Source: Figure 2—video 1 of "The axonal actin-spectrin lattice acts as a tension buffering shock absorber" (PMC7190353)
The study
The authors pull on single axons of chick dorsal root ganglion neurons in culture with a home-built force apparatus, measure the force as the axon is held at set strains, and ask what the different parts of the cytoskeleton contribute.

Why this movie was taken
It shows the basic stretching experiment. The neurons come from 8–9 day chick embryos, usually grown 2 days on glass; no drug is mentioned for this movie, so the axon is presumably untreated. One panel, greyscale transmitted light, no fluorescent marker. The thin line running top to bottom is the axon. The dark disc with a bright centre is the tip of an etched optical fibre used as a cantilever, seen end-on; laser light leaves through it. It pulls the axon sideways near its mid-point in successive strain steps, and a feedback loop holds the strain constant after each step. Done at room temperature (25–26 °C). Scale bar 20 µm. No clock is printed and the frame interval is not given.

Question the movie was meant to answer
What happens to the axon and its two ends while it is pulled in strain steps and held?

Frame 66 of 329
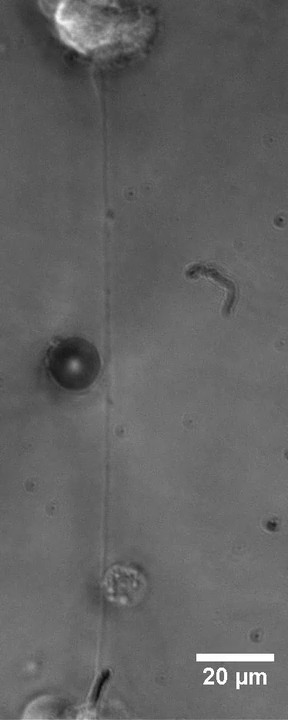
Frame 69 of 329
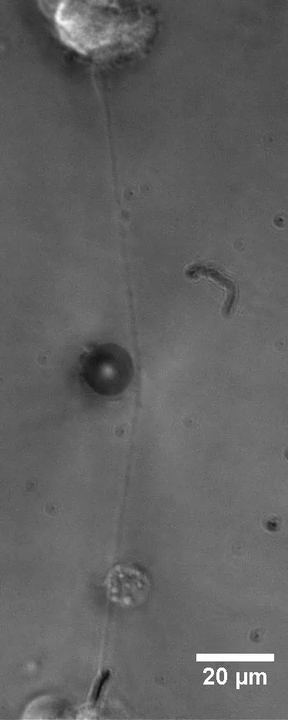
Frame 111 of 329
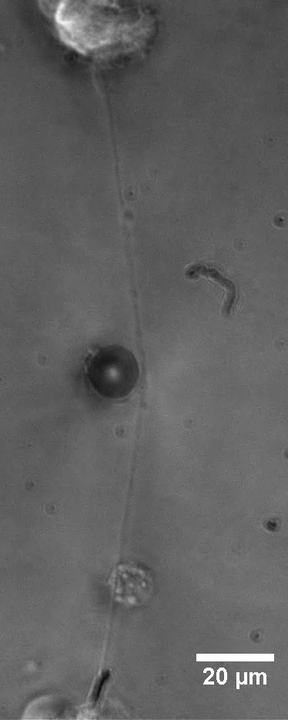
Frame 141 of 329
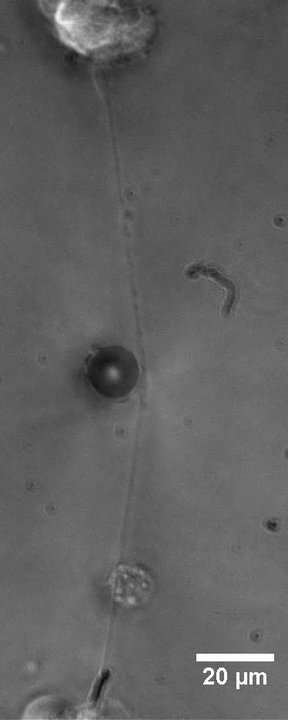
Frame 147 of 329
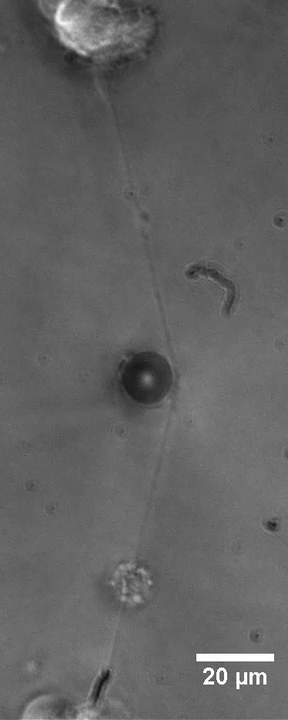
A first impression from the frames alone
Stretch is graded along the axon, highest next to the large cell body. The midway thickening and the one just beyond the fibre act as natural markers. By the end, the length from cell body to midway thickening has grown about 16% or more. In the third hold the thickening-to-thickening segment has grown roughly 6% by eye, and the rest of the axon toward the far cell about 2%. Within one free arm, tension should be nearly the same all along, so a difference there suggests that the proximal shaft is more compliant, or that hidden length is fed in from the cell body or a peeling adhesion. The difference between the two arms is explained partly by the fibre's oblique path.

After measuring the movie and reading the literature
Uneven axon stretch, much of it from pulling
In one axon pulled sideways, the side nearer the cell body lengthened more than the marked part beyond the probe, but the probe's slanting path and the shifting cell body may explain much of this, so a softer stretch of axon next to the cell body is not shown.

The decisive tests of cause, namely a perpendicular pull, adhesion imaging, focus depth and dense markers, cannot be run on these movies. What follows is one axon in four holds, with a second axon only as a hint.

Stretch along this axon is uneven. After removing repeated frames and checking drift, I followed natural spots. Between the midway thickening and a spot just before the fibre, length grows 1.1, 4.0, 5.3 and 8.5%, close to the overall geometric strain of 0.9, 2.9, 5.3 and 7.7%. Beyond the fibre, two small spots keep their distance from the bead within 1.5% after the first pull. That far-side result is fragile: one spot drifts, and an independent pattern correlation failed.

The cell-body segment lengthens almost 19% from a fixed point, confirming the reader's number. But the cell-body rim moves toward the fibre in four of four pulls, reaching 1.2 um, and the axon's exit shifts as a bent, out-of-focus neck opens. In the cell body's frame the increase is 11-15%. It exceeds the next segment in four of four holds by one measure, but clearly in only two of four by the other. The piece around the fibre stretches as much as the cell-body segment in the third pull, so there is no simple gradient.

My preferred account of the difference between arms is that the fibre slides about 27 px toward the far end and partly drags the axon. Cell body to bead lengthens between the free-sliding and fully sticking predictions in three of three measurable holds. Against this, the middle segment sits at the free-sliding value in four of four holds, so drag cannot be the whole story.

For the excess beside the cell body I favour neck straightening and exit movement; the excess is only 1-2.7 um. Against it, the thickening creeps 1.6-2.0 px in the last two holds while the rim moves at most 0.3 px. Something between them lengthens, and neck, adhesion and shaft cannot be separated. A softer proximal shaft stays possible, about 20%.

The release movie points the same way (9.7 versus 6.1%) but within a 3-point error.

The source text read and the figures opened (Fig 2, its four supplements, Fig 3 supplement 3, Fig 5 supplement 2) report only global strain. The paper assumes fixed ends and says recordings with a moving cell body were discarded, yet it moves here. I saw no effect on its plotted data and claim none. Marker-based local strain in towed chick axons is already described (PMC6275320).

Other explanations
(1) Softer or length-supplying proximal shaft: about 20%. For: excess left after rim subtraction; creep of B without the rim; same direction in video 2. Against: B-F equals nominal strain; F-bead stretches as much as the cell-body segment; no reliable marker between neck and B (A-B 0% by profile to h3, a check, about 5% by eye).
(2) Changing tilt of the out-of-focus neck: about 30% as a contributor; no z data.
(3) Organelle transport: unlikely for B (large; SD 0.1-0.3 px in h0-h3), possible for p, q and F; p drifts about 5 px within h2.
(4) Local contact deformation near the fibre raising F-bead: possible, untested.
(5) Stage drift or repeated frames: excluded.

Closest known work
Nearest paper opened: PMC6275320 (passages), a review describing docked mitochondria used to track subcellular strain rate in chick sensory neurons under towing needles, and bound beads moving with them during growth (citing O'Toole 2015, Lamoureux 2010). Same: internal markers, location-dependent strain. Differs: needle attached to the growth cone and slower motion, no sideways fibre, no cell-body-end displacement. Left as new: only a local strain tally for one sideways-pulled axon, showing that its ends move. PMC7190353 (source, opened): global strain only. PMC5544698 (abstract only): bulk forward movement of microtubules and organelles. PMC2975647 (abstract only): axonal viscosity by towing needles. Chetta 2010 on uneven strain: from memory, not found, a lead only.

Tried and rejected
Far-arm pattern correlation: failed, control loose too. Phase correlation of the whole cell body under-reads deformation; replaced by rim matching. Automatic far-arm tracing failed in two holds; replaced by line fits. Spot A and short intervals B-C, E-F too noisy: E-F even appears to shorten, 14.3 to 12.6 px in h3. Video 2 first trace off-centre, repeated with line fits, intermediate states unused. 'Stretch highest next to the cell body and falling steadily' rejected because F-bead stretches as much. Not testable: frame interval, z tilt, adhesion, axon beyond the round cell.

